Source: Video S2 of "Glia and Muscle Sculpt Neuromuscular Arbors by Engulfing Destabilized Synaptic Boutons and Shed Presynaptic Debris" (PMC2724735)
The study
The authors examine how motor neuron endings on larval body wall muscle grow, what happens to presynaptic membrane there, and what part neighbouring glia and muscle cells play. They use fixed and live imaging and genetic manipulation of the engulfment receptor Draper.

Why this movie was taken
Fixed preparations show where glial membranes lie at the NMJ but not how they behave over time, so peripheral glia were filmed in living third-instar larvae. Membrane-tethered GFP (mCD8-GFP, green) is expressed in peripheral glia with Gliotactin-Gal4; neurons and muscle carry no marker described for this movie. No mutation or stimulation is mentioned. There is one panel. The caption says the view includes a distal tip and a branch point, but neither is labelled. The whole movie covers 6 min in 60 frames (about 6 s per frame if evenly spaced). No clock or scale bar is visible in the frames supplied. The methods describe both intact and dissected larvae; which was used here is not stated.

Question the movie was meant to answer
Over several minutes, do glial membranes at the NMJ change in shape or extent or stay the same, and where?

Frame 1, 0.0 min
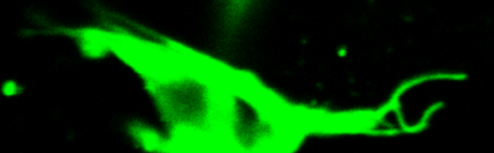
Peripheral glia sheath motor axons in layers from the nerve out to the larval body wall muscle. Gliotactin-Gal4 is used as a driver for the subperineurial layer, whose septate junctions seal axons from the potassium-rich hemolymph; the innermost wrapping glia do not reach the NMJ (PMC3362601). In other work that seal ends just before the first bouton, although glial processes can extend beyond it into the synaptic region (PMC3362601). Growing terminals shed presynaptic membrane, and glia carrying the engulfment receptor Draper are candidates to clear it, which would require membrane that can reach the synapse. The movie asks whether that membrane moves.

mCD8-GFP outlines only glial membrane here, so axon, boutons and muscle have to be inferred. The glia spread as a broad sheet, probably around the branching nerve, with two dimmer areas that could be nuclei, which exclude the membrane marker, or thin places or gaps in the sheet. The sheet narrows to a stalk that splits into slender processes, one gently arched and another hooked, joined near their base by fine bridges. These are probably the distal tip, and their thin shape would suit extension and retraction. The stalk's edge carries faint, small bumps, and isolated puncta lie beyond it, possibly glial fragments or out-of-plane processes. Saturated signal hides folds within the sheet, so change will be readable mainly at edges and tips. One frame cannot show whether any process is moving.

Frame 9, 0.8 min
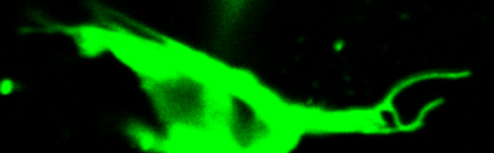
The glial distal tip is remodelling within a minute: membrane spreads from the end of the stalk into the fork between its two processes. The small lower opening shrinks and largely fills, and the fine bridge crossing the fork is absorbed into the advancing stalk edge. By 0.8 min one small oval gap remains, bounded distally by the strand linking the processes. The filling is gradual and confined to this site, as expected if a thin lamella, probably actin-driven, webs across a scaffold of finer processes. Membrane sliding into the focal plane could look similar.

The arched process also lengthens slightly, its tip moving outward although the preparation drifts the opposite way. The hooked process changes little beyond some straightening. The broad sheet keeps its outline and both dim areas, so stability there contrasts with activity at the tip. The brightest isolated punctum jitters and changes shape, so it is probably loosely held; its identity remains unclear.

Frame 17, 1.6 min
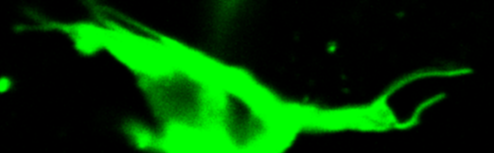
The glia finish closing the fork, and their tip becomes a continuous web of membrane. The last gap barely changes at first, then shrinks quickly from about 1.1 min toward its lower distal corner, and it is gone by about 1.5 min. Membrane stops at the strand linking the two processes, which becomes the new leading edge. This directional closure supports the earlier idea of a lamella spreading between finer processes, probably driven by actin at its margin. The filled area is still mottled, as expected if the new membrane is thin or folded.

Both processes also reach slightly farther out while the rest of the preparation drifts the opposite way. A faint veil appears along the outer side of the arched process, near its tip, within one frame interval at about 1.3 min and stays. It could be a thin glial lamella, but so sudden an arrival also fits membrane moving into the focal plane. The arched process's own gradual dimming is a separate change and is probably focus, because the sheet's dim areas darken with it. The broad sheet keeps its shape, so remodelling remains confined to the distal tip.

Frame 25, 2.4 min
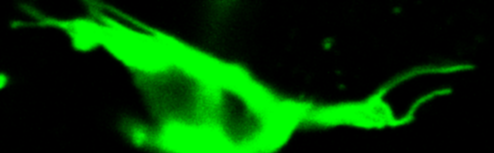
The glia shift from filling the fork to extending both processes. The hooked process grows most: its tip advances outward fairly steadily, a little faster after about 2.1 min, and levels off so that it runs roughly parallel to its neighbour. The arched process gains less. Both advance against the drift of the preparation, so this looks like real protrusion, probably by actin polymerising near the tips, though a process rising into focus could add apparent length.

The web between them persists without reopening, so the closure was not a brief flicker. Its distal edge goes from nearly straight to bowed outward, while its interior stays mottled inside a bright rim, as expected of a thin or ruffled lamella with a folded margin.

At the stalk's junction with the sheet, signal falls and the lower border blurs. Membrane could be thinning there, but gradual tilt or defocus is as likely. The broad sheet otherwise holds its shape.

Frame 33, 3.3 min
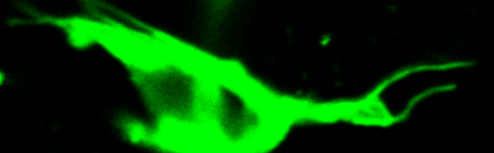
The glial tip keeps growing while its web tightens. The hooked process lengthens by about another 13% from the fork, close to its previous rate; its tip seems slower only because the whole preparation is drifting the opposite way. The arched process roughly holds its length. The hooked process's total mCD8-GFP signal in this plane has not risen since the start, although it is now about 70% longer and dimmer along its length. That suggests membrane already in the process is drawn out thinner rather than much new membrane being added, though part of it may lie out of plane. The kink near its base smooths out, and the web's bowed distal edge pulls straight, making a taut triangle. Tension along the processes and web margin would explain this. The web stays closed, with thin or folded membrane still mottled inside its rim.

Between about 3.0 and 3.2 min the arched process, the isolated punctum and the borders of the sheet's dim areas all sharpen together, and the stalk's junction with the sheet regains most of its signal. This indicates a focus shift, so the earlier fading there was mostly defocus. The faint veil on the arched process's outer side keeps its brightness through the same shift, so it is not simply blur of that process. The sheet still shows no convincing remodelling.

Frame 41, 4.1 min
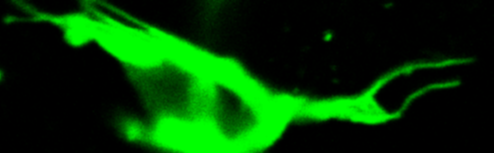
The glial tip keeps extending, with its fork now firmly webbed. The hooked process lengthens by about another 11%, hardly slower than before once the drift of the preparation is allowed for. The arched process holds its tip position while its base drifts back, so it too lengthens, by roughly 7%. The web stays closed and its dark mottling fades somewhat; the lamella could be thickening or its folds flattening, but the sheet's dim areas change brightness at the same time, so focus may explain it. The web's distal edge goes from straight to slightly concave, and its lower corner stays fixed while becoming slimmer where it joins the hooked process. That fits a membrane margin under tension, with membrane perhaps being drawn outward into the process, though this flow is not visible itself.

Around 4.0 min a small bump appears partway along the arched process's inner side and stays, slightly larger, over the next frames. It could be a budding side branch or a local swelling or fold.

The broad sheet keeps its outline; slight blurring where the stalk joins it again suggests defocus. Activity therefore remains concentrated at the distal tip.

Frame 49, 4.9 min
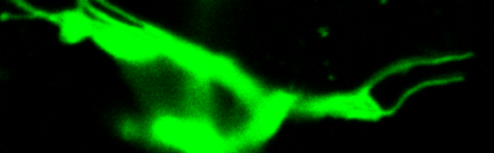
The glial tip is still extending its hooked process while the web margin shifts only slightly. The hooked process grows by roughly another 12%, the same steady pace as before and well beyond the drift of the preparation; the arched process gains about 4%. The web's edge stays concave to about 4.6 min and is nearly straight by 4.9 min, without the fork reopening. Its lower corner keeps its place relative to the sheet. The straightening comes mostly from the edge's upper part drawing back a little toward the stalk between about 4.6 and 4.8 min, just as focus changes, so it is weak evidence for retraction. The base of the hooked process stays thin, as expected if membrane in the growing process is being drawn out.

The bump on the arched process's inner side persists and protrudes slightly more than at 4.1 min, so it was not a passing flicker, but it has not become a branch.

The arched process and isolated punctum dim together around 4.6 min and then partly recover, pointing to focus. Fading where the stalk meets the crisp-edged sheet is probably also focus or tilt, rather than detachment. The sheet itself stays stable.

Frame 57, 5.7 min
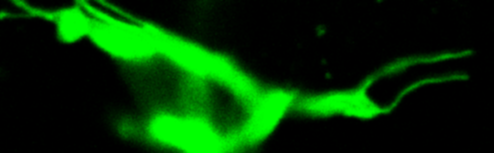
The arched process pushes out a clear side swelling while the hooked process goes on lengthening. Between about 5.0 and 5.5 min the bump on the arched process's inner side enlarges until it protrudes about as far as the process is wide, then blurs as the whole process dims by 5.7 min. Its growth while the process was in focus favours local membrane accumulation, either a side bud or a varicosity; no slender branch emerges from it. The faint veil on the opposite, outer side disappears within one frame interval at about 5.3 min, with no matching focus jump. That membrane may have retracted or slipped out of the plane.

The web's distal edge, straight at 5.0 min, bows inward by about 5.2 min and stays concave, while its lower corner holds its place. A concave margin hung between two anchored corners fits a lamella under tension, perhaps actomyosin-driven; membrane may also feed into the process, though no flow is visible. The original gaps do not reopen. The hooked process gains about another 8% against the drift, while the arched one gains little.

The sheet and stalk junction brighten near 5.2 min and dim together by 5.7 min, which indicates focus. This supports the earlier reading that the sheet is stable while the distal tip remodels.

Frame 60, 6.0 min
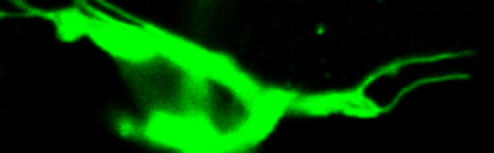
The glial tip is nearly steady over these last seconds, and most of the apparent change is focus. The sheet, the small lobe at its far end, the stalk junction and the brightest punctum brighten or sharpen together, while the fainter puncta and the arched process's tip dim, as expected if the plane shifts across a tilted preparation. The sheet therefore neither gains membrane nor closes its dim areas.

Both processes hold their length within frame-to-frame variation. The web keeps its concave edge, with a bright rim around mottled membrane, consistent with a thin or folded lamella under tension. As the arched process sharpens, its inner-side bump returns: its blurring at 5.7 min was probably defocus, so a short side bud remains possible alongside a varicosity or fold.

Over six minutes, then, glial membrane stays stable proximally but webs, extends and retracts distally. Such mobility could let glia reach shed presynaptic membrane, though neither contact nor engulfment is visible here.

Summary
Peripheral glia ensheath motor axons out to the body wall muscle. Here one glial sheet narrows to a stalk with two slender processes, probably the distal tip. Between 0 and about 1.5 min, membrane spread across the fork between the processes, absorbed a fine bridge and closed the gaps into a continuous web. Protrusion ran throughout. From about 1.6 min the hooked process extended at a nearly steady pace, reaching about 2.3 times its starting length by 6.0 min as it straightened and thinned. The arched process's tip advanced about half as far, with its quickest gain in the first minute. Both advanced against the drift of the preparation. The web's margin bowed outward near 2.0 min, was straight by 3.3 min, turned slightly concave around 4.1 to 4.6 min, straightened again and was clearly concave after about 5.2 min, without the gaps reopening. A bump appeared on the arched process at about 4.0 min and enlarged by 5.5 min; a faint veil on its outer side was visible only from about 1.3 to 5.2 min. Actin-driven spreading and membrane tension would explain the web, but neither was measured. The sheet kept its general outline. Its dim areas look broader and the stalk junction fainter by 4.9 min, probably from focus or tilt, though slight thinning cannot be excluded.

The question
Yes: glial membrane changes shape and extent within minutes, mainly at the fine distal processes and the fork between them. Comparing 0.0 with 1.6 min shows the fork filling; 1.6, 3.3 and 6.0 min show process extension; 4.9 and 6.0 min show the web margin reshaping. The broad proximal sheet is largely stable. The movie answers clearly that the membrane moves, but only partly where. The branch point and tip are unlabelled, neuron and muscle are unmarked, and one tilting focal plane limits judgement of the sheet. It is a single example, and it shows neither synaptic contact nor engulfment. Elsewhere, perineurial processes at wandering third-instar NMJs imaged an hour apart showed local extension and retraction but no net change in area (PMC3362601), so the growth seen here need not be lasting.

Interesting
1. Membrane webs across a scaffold of fine processes. Glia may explore with filaments, then consolidate coverage with a lamella. I am fairly confident of the filling, less of the mechanism. Test with rapid z-stacks, a glial actin reporter, and Rac or Arp2/3 disruption.

2. The hooked process more than doubles in length while its total mCD8-GFP signal in this plane stays flat or falls slightly and its brightness along its length roughly halves. It may be drawn out from membrane it already holds, rather than fed by the web, although movement out of focus could hide added membrane. The lengthening is clear; the membrane budget is tentative. Test with z-stacks, and by photoconverting a membrane marker in the web or laser-cutting the process and measuring recoil.

3. The two processes grow unequally and end nearly parallel. They may follow a shared substrate, such as the muscle surface or a bouton string, or may simply straighten under tension. The alignment is clear, the cause a guess. Test with two-colour imaging of glia with neuronal membrane or postsynaptic muscle, asking whether tips track boutons or shed presynaptic debris, including in *draper* mutants.

